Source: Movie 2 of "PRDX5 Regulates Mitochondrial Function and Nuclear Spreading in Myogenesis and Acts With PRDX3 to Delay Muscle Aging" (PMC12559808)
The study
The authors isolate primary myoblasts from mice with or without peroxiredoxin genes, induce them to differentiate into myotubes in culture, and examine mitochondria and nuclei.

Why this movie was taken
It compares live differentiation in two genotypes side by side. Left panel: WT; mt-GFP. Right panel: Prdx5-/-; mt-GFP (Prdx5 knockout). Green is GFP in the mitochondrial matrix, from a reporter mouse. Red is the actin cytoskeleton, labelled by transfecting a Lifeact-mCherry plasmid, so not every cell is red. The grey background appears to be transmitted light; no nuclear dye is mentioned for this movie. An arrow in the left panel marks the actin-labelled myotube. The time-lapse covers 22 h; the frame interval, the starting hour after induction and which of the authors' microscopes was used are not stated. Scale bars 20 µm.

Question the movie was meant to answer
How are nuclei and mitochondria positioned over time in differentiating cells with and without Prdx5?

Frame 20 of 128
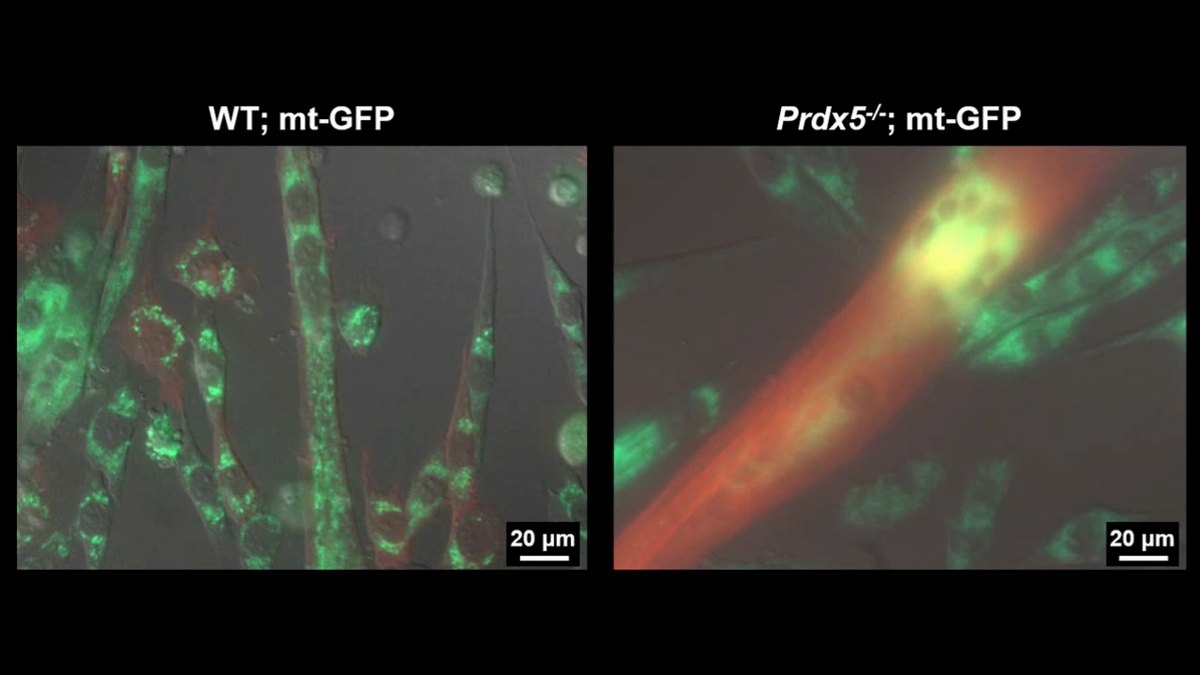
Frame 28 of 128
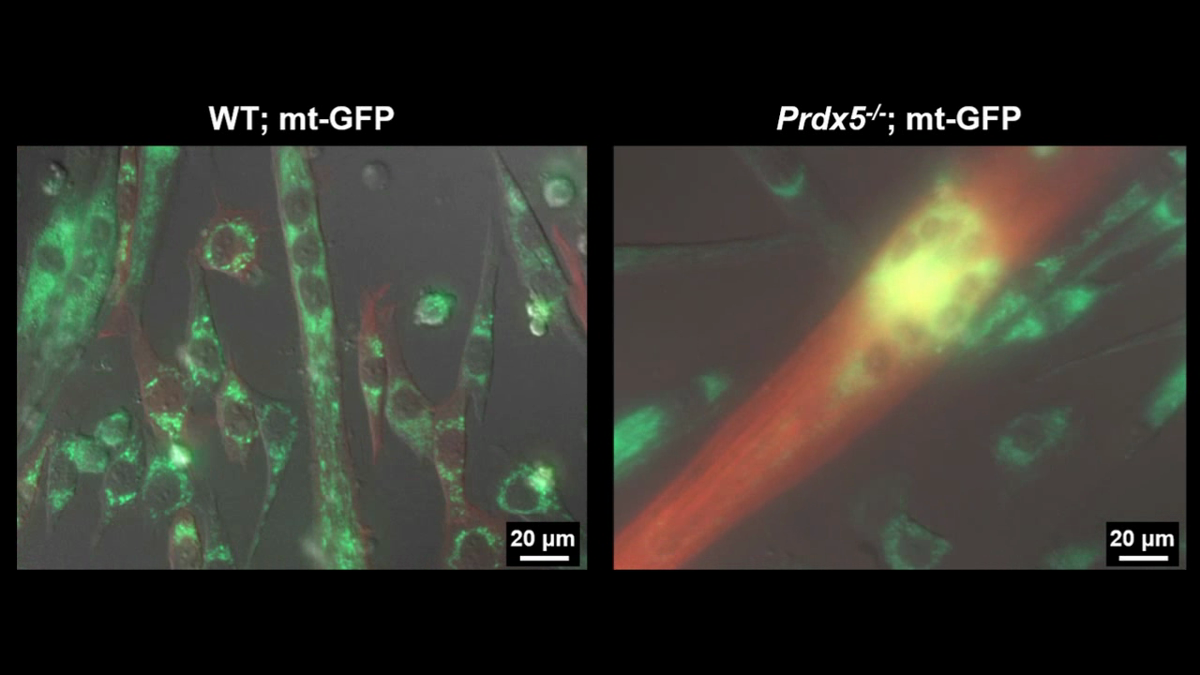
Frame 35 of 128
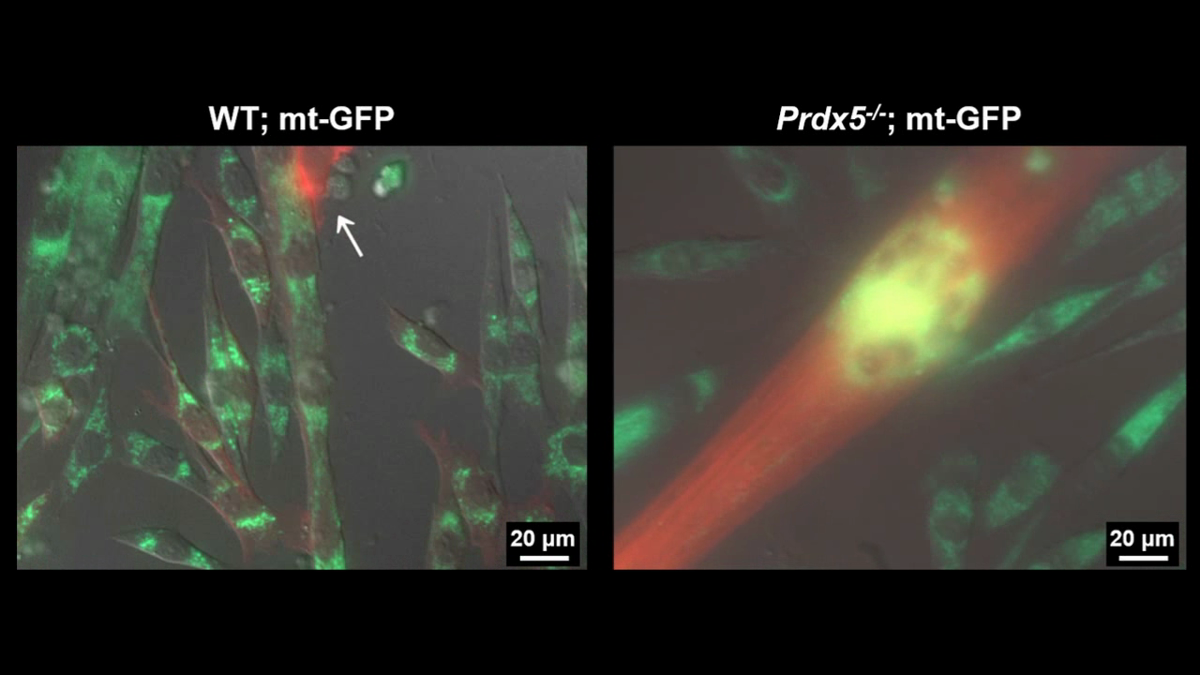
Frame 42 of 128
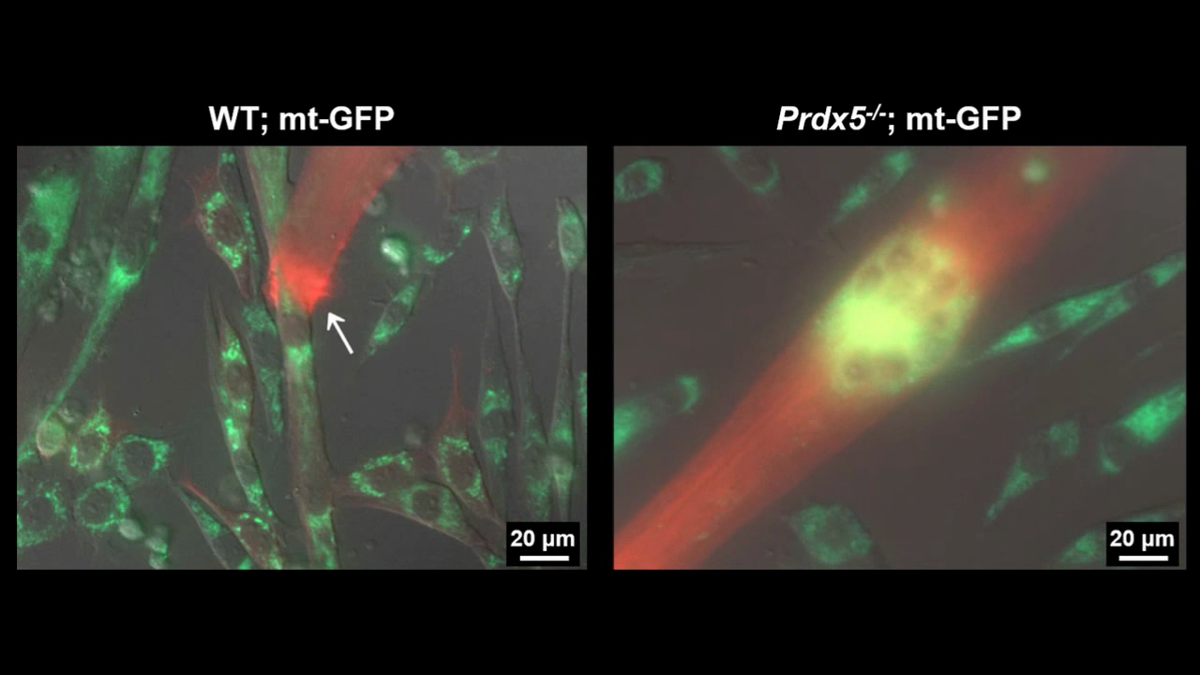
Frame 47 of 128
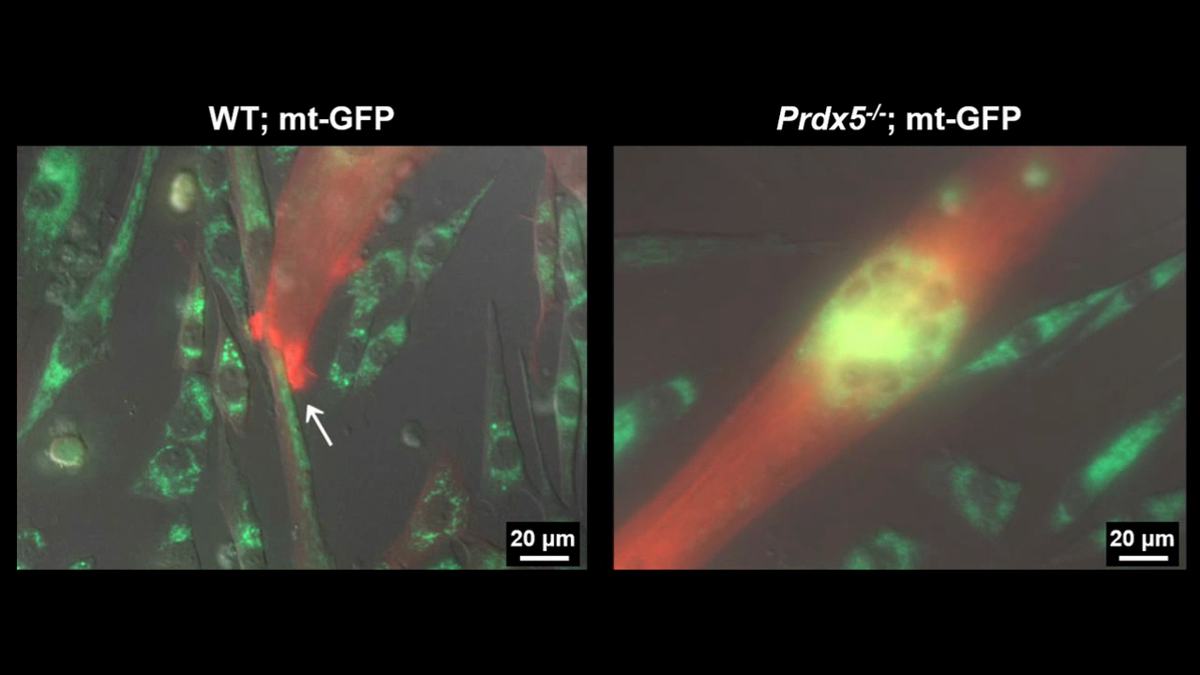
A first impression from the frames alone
Two mergers with opposite kinematics: the rosette meets the first incoming nucleus but retreats from the later three. Seen: around frames 20-35 the rosette shifts down the shaft toward the nucleus inherited with the fused lobe. From about frame 60 it creeps up the shaft while later nuclei approach from below, so they catch up with a retreating cluster. Inference: mutual pulling between nuclei explains the first merger. The second needs one-sided transport plus a shared upward drift, cytoplasmic flow or tube sliding. The reversal occurs about when the shaft nuclei appear, so the two may share a driver.

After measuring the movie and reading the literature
Nuclear cluster reverses course while collecting nuclei
In one Prdx5-lacking muscle cell in culture, a large cluster of nuclei moved about 80 µm one way and about 40 µm back, while four of the six single nuclei seen in the tube moved in one direction toward it and two moved away; what drives either motion was not tested.

Everything below is one myotube and one reversal; no cause was tested.

The observation holds. In the Prdx5-/- panel the nuclear rosette travels down the tube from frame 11 to about 57, roughly 80 µm, then returns about 40 µm by frame 107 and stops. Both edges agree on the turning point. It is not stage drift: the far lower-shaft texture hardly moved while the rosette advanced, and the method recovered a synthetic shift.

The details need correction. The fused lobe brings three nuclei. One goes up to meet the descending rosette; the other two go down and are lost from view. Descent starts before frame 20 and lasts about 25 frames after the first nucleus joins. Three later nuclei travel up at 10-13 px/frame and close on a rosette retreating at 2-3 px/frame; the second was not tracked to the end.

Thus four of six single nuclei moved up the shaft toward the cluster, in both mergers, and only the cluster changed direction. That weakens the idea of two opposite nuclear mechanisms. But two of six moved away, and only the first joining nucleus clearly moved against the stream; the later three moved the same way as the rosette and could be partly carried.

Mutual pulling is a poor account of the first merger: the rosette is fastest when the nucleus is furthest and nearly still. A brief speed-up around its joining (3.8 to 5.3 px/frame) counts for pulling, but a similar swing occurs later without a merger. Retreat continues after the last nucleus reaches the rosette.

Lower-shaft width rises and falls with rosette position (r = 0.82-0.90 at four positions, 0.46 at a fifth), yet rate correlations are good at only two of five. Cortex texture mostly moves the same way more slowly, with outliers. The reading I favour, at about 50%, is redistribution of tube contents with nuclear centration superposed. Motor transport of the cluster, with the tube following, is not excluded.

The link between reversal and the arrival of shaft nuclei is weak: arrival is set by the field edge and the rosette had long been slowing. Fusion itself lies in the jump between frames 10 and 11.

No other movie offers a repeat (Movie 4 not viewed), and there is no matched wild-type event, so nothing is attributed to Prdx5. The paper shows clustering at fixed times. Nuclei drawn to a central cluster are known (PMC3859928); a cluster reversing with tube width is what I did not find in print, after a limited search that missed the key primary papers.

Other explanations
A. Mutual pulling as main driver of the rosette, about 15%. For: A and the rosette approach; rosette velocity rose from 3.8 (f29) to 5.3 (f32) around A's joining, though a similar swing (2.9 to 4.0) occurs at f38-41. Against: the rosette is fastest when A is furthest and nearly still; descent continues about 25 frames after A joins; B and C leave; retreat continues at about -2 px/frame after L3's last position at f92.
B. Rigid tube sliding, about 5%. Against: most lower-shaft windows are near still while the rosette descends; surface blob A moved +24 px during f28-55 while the rosette moved about +80, then -54 px against -23 during f55-70. Blobs may be loose or living objects.
C. Motor-driven transport of the rosette, with tube width following, about 25%. For: it slips past the lower cortex. Against: width changes at s130-160, well beyond the rosette's lower edge (s30 at most). Not excluded.
D. Shared driver for reversal and arrival of shaft nuclei, about 15%, overlapping the main reading. For: they coincide within about 3 frames. Against: the rosette had been slowing for 40 frames; arrival time is set by the field edge; L1 then stays slow for 6 frames. L1-L3 may include returning B and C; identity cannot be traced.
E. Drift or editing artefact, under 3% for the trajectory. But f10-11 is a real discontinuity (difference 7.3 vs about 3 afterwards): fusion and onset of descent are not recorded.

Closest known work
Nearest, opened: PMC3859928 (review): newly fused nuclei are moved to the myotube centre, dynein, Par3 and Par6 on already central nuclei pulling new ones in (citing Cadot 2012). Same: single nuclei travelling to a cluster. Left as new: one cluster whose position reverses, with lower-shaft width rising and falling alongside (1 tube). The Cadot and Wilson-Holzbaur primary papers were searched for but not returned, so not opened; they may show similar behaviour.
PMC6775453 (opened): oomycete nuclei either dragged passively by bulk flow or moved or held independently. Same logic of two motions; different organism.
PMC6013246 (search result only): model of microtubule force balance between muscle nuclei.
PMC12559808: source paper.

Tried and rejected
Automatic tracking of shaft nuclei locked onto wrong spots; replaced by reading strips by eye, about ±5 px, one reader, no repeat. First texture matching overlapped the panel border and gave false zeros and bound-limited values; redone with valid windows and a synthetic control, still with some weakly correlated outliers. Open-area drift matching gave noise. Exponential descent fitted no better than a quadratic (rms 2.5 vs 1.8 px), so no post-fusion relaxation law is claimed. A threshold width was replaced by edge-gradient width. My first version spoke of nuclei homing in general; two of six went the other way, so this is narrowed.

